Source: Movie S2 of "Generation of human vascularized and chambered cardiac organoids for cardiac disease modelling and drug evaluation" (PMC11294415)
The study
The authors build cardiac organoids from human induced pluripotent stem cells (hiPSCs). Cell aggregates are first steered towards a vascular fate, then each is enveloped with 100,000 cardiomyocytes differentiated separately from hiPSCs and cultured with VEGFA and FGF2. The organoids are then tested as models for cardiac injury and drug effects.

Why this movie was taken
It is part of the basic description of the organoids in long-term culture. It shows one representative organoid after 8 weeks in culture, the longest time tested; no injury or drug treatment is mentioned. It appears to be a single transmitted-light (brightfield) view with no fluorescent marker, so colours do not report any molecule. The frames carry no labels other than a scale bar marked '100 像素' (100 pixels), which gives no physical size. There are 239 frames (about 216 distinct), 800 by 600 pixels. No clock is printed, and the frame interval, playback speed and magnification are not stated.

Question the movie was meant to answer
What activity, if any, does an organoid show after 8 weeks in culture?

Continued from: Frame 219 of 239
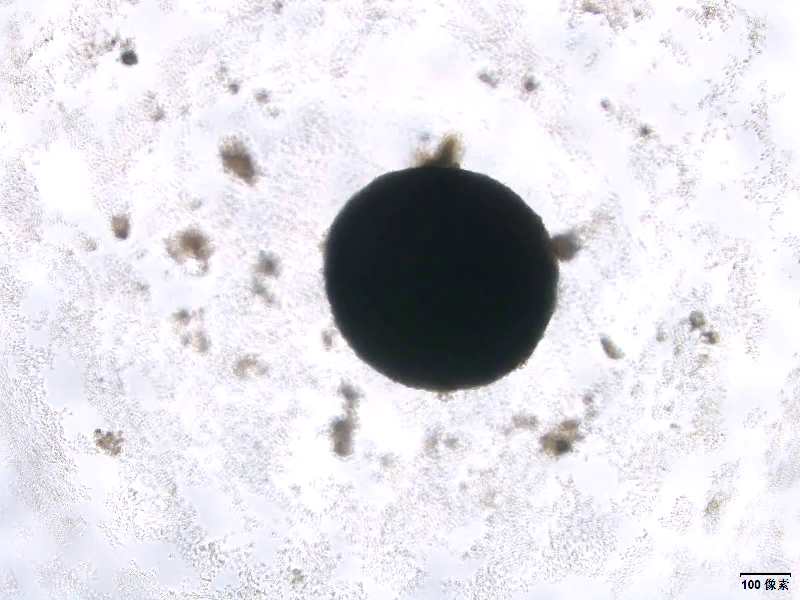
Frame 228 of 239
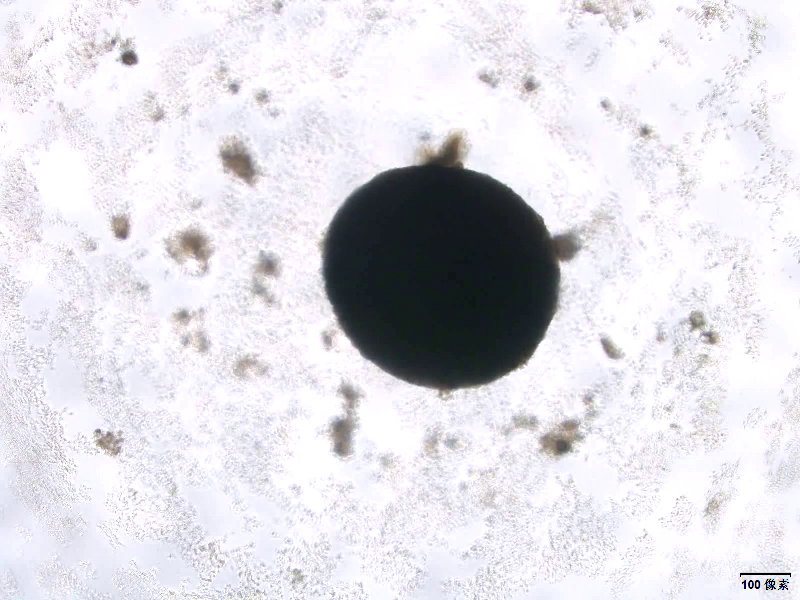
The organoid starts its fifth contraction within the predicted window, so the cardiomyocytes are still being triggered at a nearly constant interval. The tissue rests through frame 223 and has barely changed at frame 225. By frames 227 and 228 the flank facing the paired loose clumps has flattened, the side below the lateral tuft pushes out slightly and the top tuft has ridden outward with the surface, while the loose clumps stay still.

Five onsets now give four intervals of about 50 frames, with no obvious skipped or extra beat. That consistency favours one dominant pacemaking region over competing sites, which would more likely vary the timing or the direction of pull. Calcium release is probably activating much the same coupled cardiomyocytes again, because the deformation repeats the earlier pattern. At eight weeks the organoid therefore still beats spontaneously and regularly over this short recording, though contractile force and electrical maturity remain unmeasured. Relaxation from this beat has not yet been seen.

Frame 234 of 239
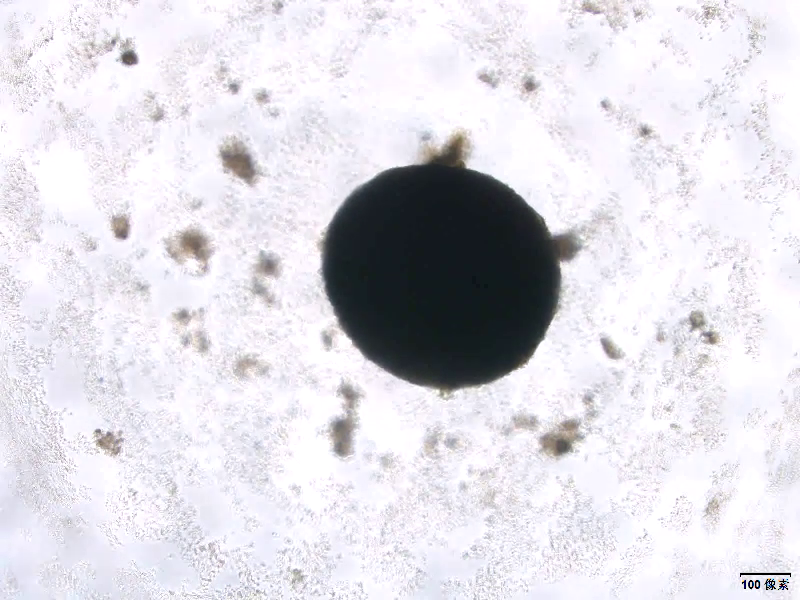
The organoid finishes its fifth contraction, holds it briefly and is just starting to let go by frame 234. The flank facing the paired clumps goes on flattening from frame 228 to about frame 229 and stays there through about frame 232. Over frames 233 and 234 it eases outward very slightly, while the opposite shoulder and the side below the lateral tuft remain pushed out and the loose clumps stay in place.

The earlier beats held at a similar delay after onset, so the sequence of fast shortening, short hold and slower recovery is repeating. Probably cytosolic calcium stays high enough for a few frames to keep cross-bridges cycling, and then SERCA and sodium–calcium exchange begin to lower tension enough for recoil. The outline cannot distinguish sustained force from slow early relaxation. Earlier fast recoils took about seven frames or more and were followed by a slow tail, so the recording will probably end before this one is complete.

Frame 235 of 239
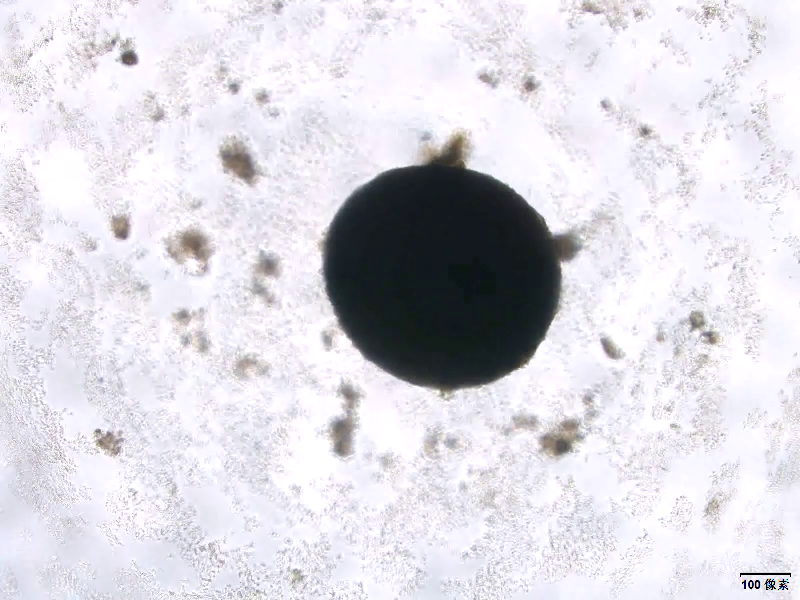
The organoid continues into relaxation in this single step, though the changes are small. The flank facing the paired loose clumps fills out slightly, the opposite shoulder begins to settle, and the side below the lateral tuft bulges further, as it did early in each previous recovery. The lateral tuft and the loose clumps hold still. The picture is refreshed here, so part of the step may have occurred a frame or so earlier, and the darker patch inside the body is a compression block rather than a change in the tissue.

The fifth beat is therefore leaving its contracted shape about nine frames after onset. Tension is probably falling first in some regions while others still pull, or the body is rocking back as it softens; the outline cannot separate these. Only four frames remain, so the slow tail of this recovery will not be seen. The evidence for full return rests on the earlier cycles.

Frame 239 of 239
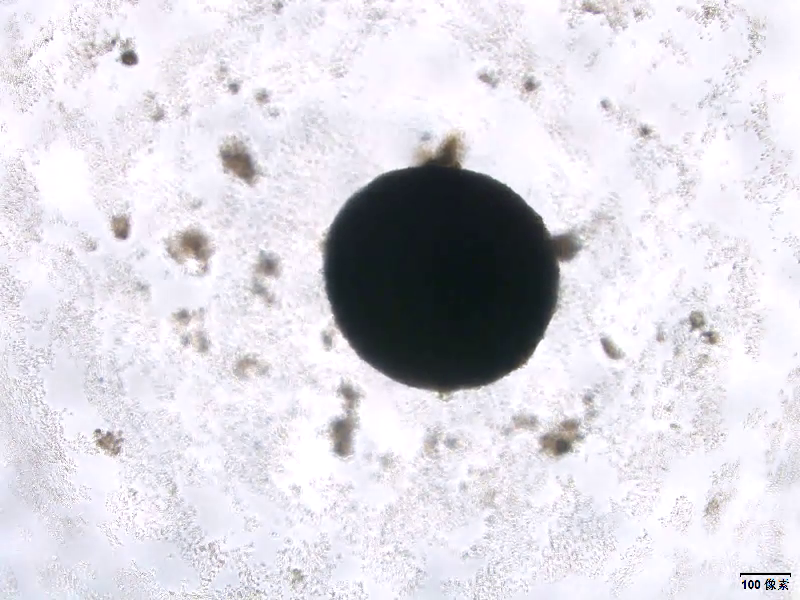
The organoid carries out most of the relaxation from its fifth beat as the recording ends. The side below the lateral tuft reaches its greatest bulge near frame 236, then draws in. The flank facing the paired clumps fills out through every frame, and the top tuft eases back with the surface in the final two, while the loose clumps stay put. By frame 239 the flank has recovered more than four-fifths of its displacement, so calcium removal has probably lowered cross-bridge tension enough for the stretched tissue to recoil. Only the slow last part of the return is not recorded.

Across the movie, five onsets about 50 frames apart, with reversible deformation, show that this organoid still contracts spontaneously and regularly at eight weeks. One dominant pacemaking region driving coupled cardiomyocytes remains the simplest explanation. The outline cannot show electrical activity, force, vessels or the health of the core, and one organoid followed briefly cannot establish maturity or long-term rhythm stability.

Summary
The organoid is a compact ball of human cardiac tissue that beats without external pacing being mentioned. In such tissue, cardiomyocytes reach threshold by themselves, calcium entry triggers release from the sarcoplasmic reticulum, myosin shortens the cells, and calcium removal lets them relax. Gap junctions can spread the impulse, although neither voltage nor calcium is visible here.

The tissue rests at first, then begins contractions near frames 25, 74–75, 125, 175–176 and 226. Each contraction takes four or five frames: the flank facing the paired loose clumps flattens by about 2 percent of the body's width, the opposite shoulder and the side below the lateral tuft push out, and the top tuft moves with the surface, while loose clumps stay still. The long axis of the outline grows and the short axis shrinks by about 2 percent each, with little change in its area. After a hold of about four frames, most of the recoil takes about seven frames and a slow tail takes a further 15 to 30. During recoil the side below the lateral tuft bulges further before it draws back. The fifth recovery was mostly complete at frame 239. Onsets are 49 to 51 frames apart, or roughly 30–36 beats per minute if playback is real time at 25–30 frames per second.

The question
After eight weeks, this organoid contracts spontaneously, repeatedly and at nearly constant intervals. The movie answers clearly that contractile activity persists. The evidence is the five onsets near frames 25, 74–75, 125, 175–176 and 226, with full returns after the first four. The movements are small, but they repeat in the same direction against stationary clumps, which argues against drift or compression.

It answers only partly how well the tissue works. True rate, force, conduction, vessel function and core viability cannot be read from the outline, and one short recording of one organoid cannot show long-term stability or how typical it is.

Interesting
1. The surface deforms in much the same direction on every beat and returns by a different path: the shoulder recoils before the flank, and the body swings toward the lateral tuft on the way back. Cardiomyocytes may be unevenly aligned, regions may relax at different times, or the organoid may rock where it rests. The repetition is fairly secure; its cause is not. Recording from several angles, freeing the organoid, then staining troponin and sarcomeres in cleared tissue would separate these.

2. Contractions are evenly spaced, with no obvious extra beat. The study's day-15 movie, of an organoid not known to be the same one, shows more variable spacing, about 49 to 62 frames, but neither movie's frame rate is stated, so rates cannot be compared. One dominant pacemaking region probably drives the tissue. The regularity is moderately sure over four intervals; the single source is a guess. Calcium or voltage imaging could map its origin, and funny-current block with ivabradine or gap-junction block could test pacing and coupling.

3. Shortening is faster than recovery, which has a fast and a slow phase. Slow calcium clearance could explain this, but so could stiff or viscous matrix, or normal cardiac mechanics. In other hiPSC-derived cardiomyocytes, calcium removal speeds up with longer culture (PMC10076390), so age may matter. The asymmetry is fairly secure, its cause unknown. High-speed imaging of calcium and motion together, with SERCA inhibition and stiffness measurements, at younger and older ages, would distinguish them.

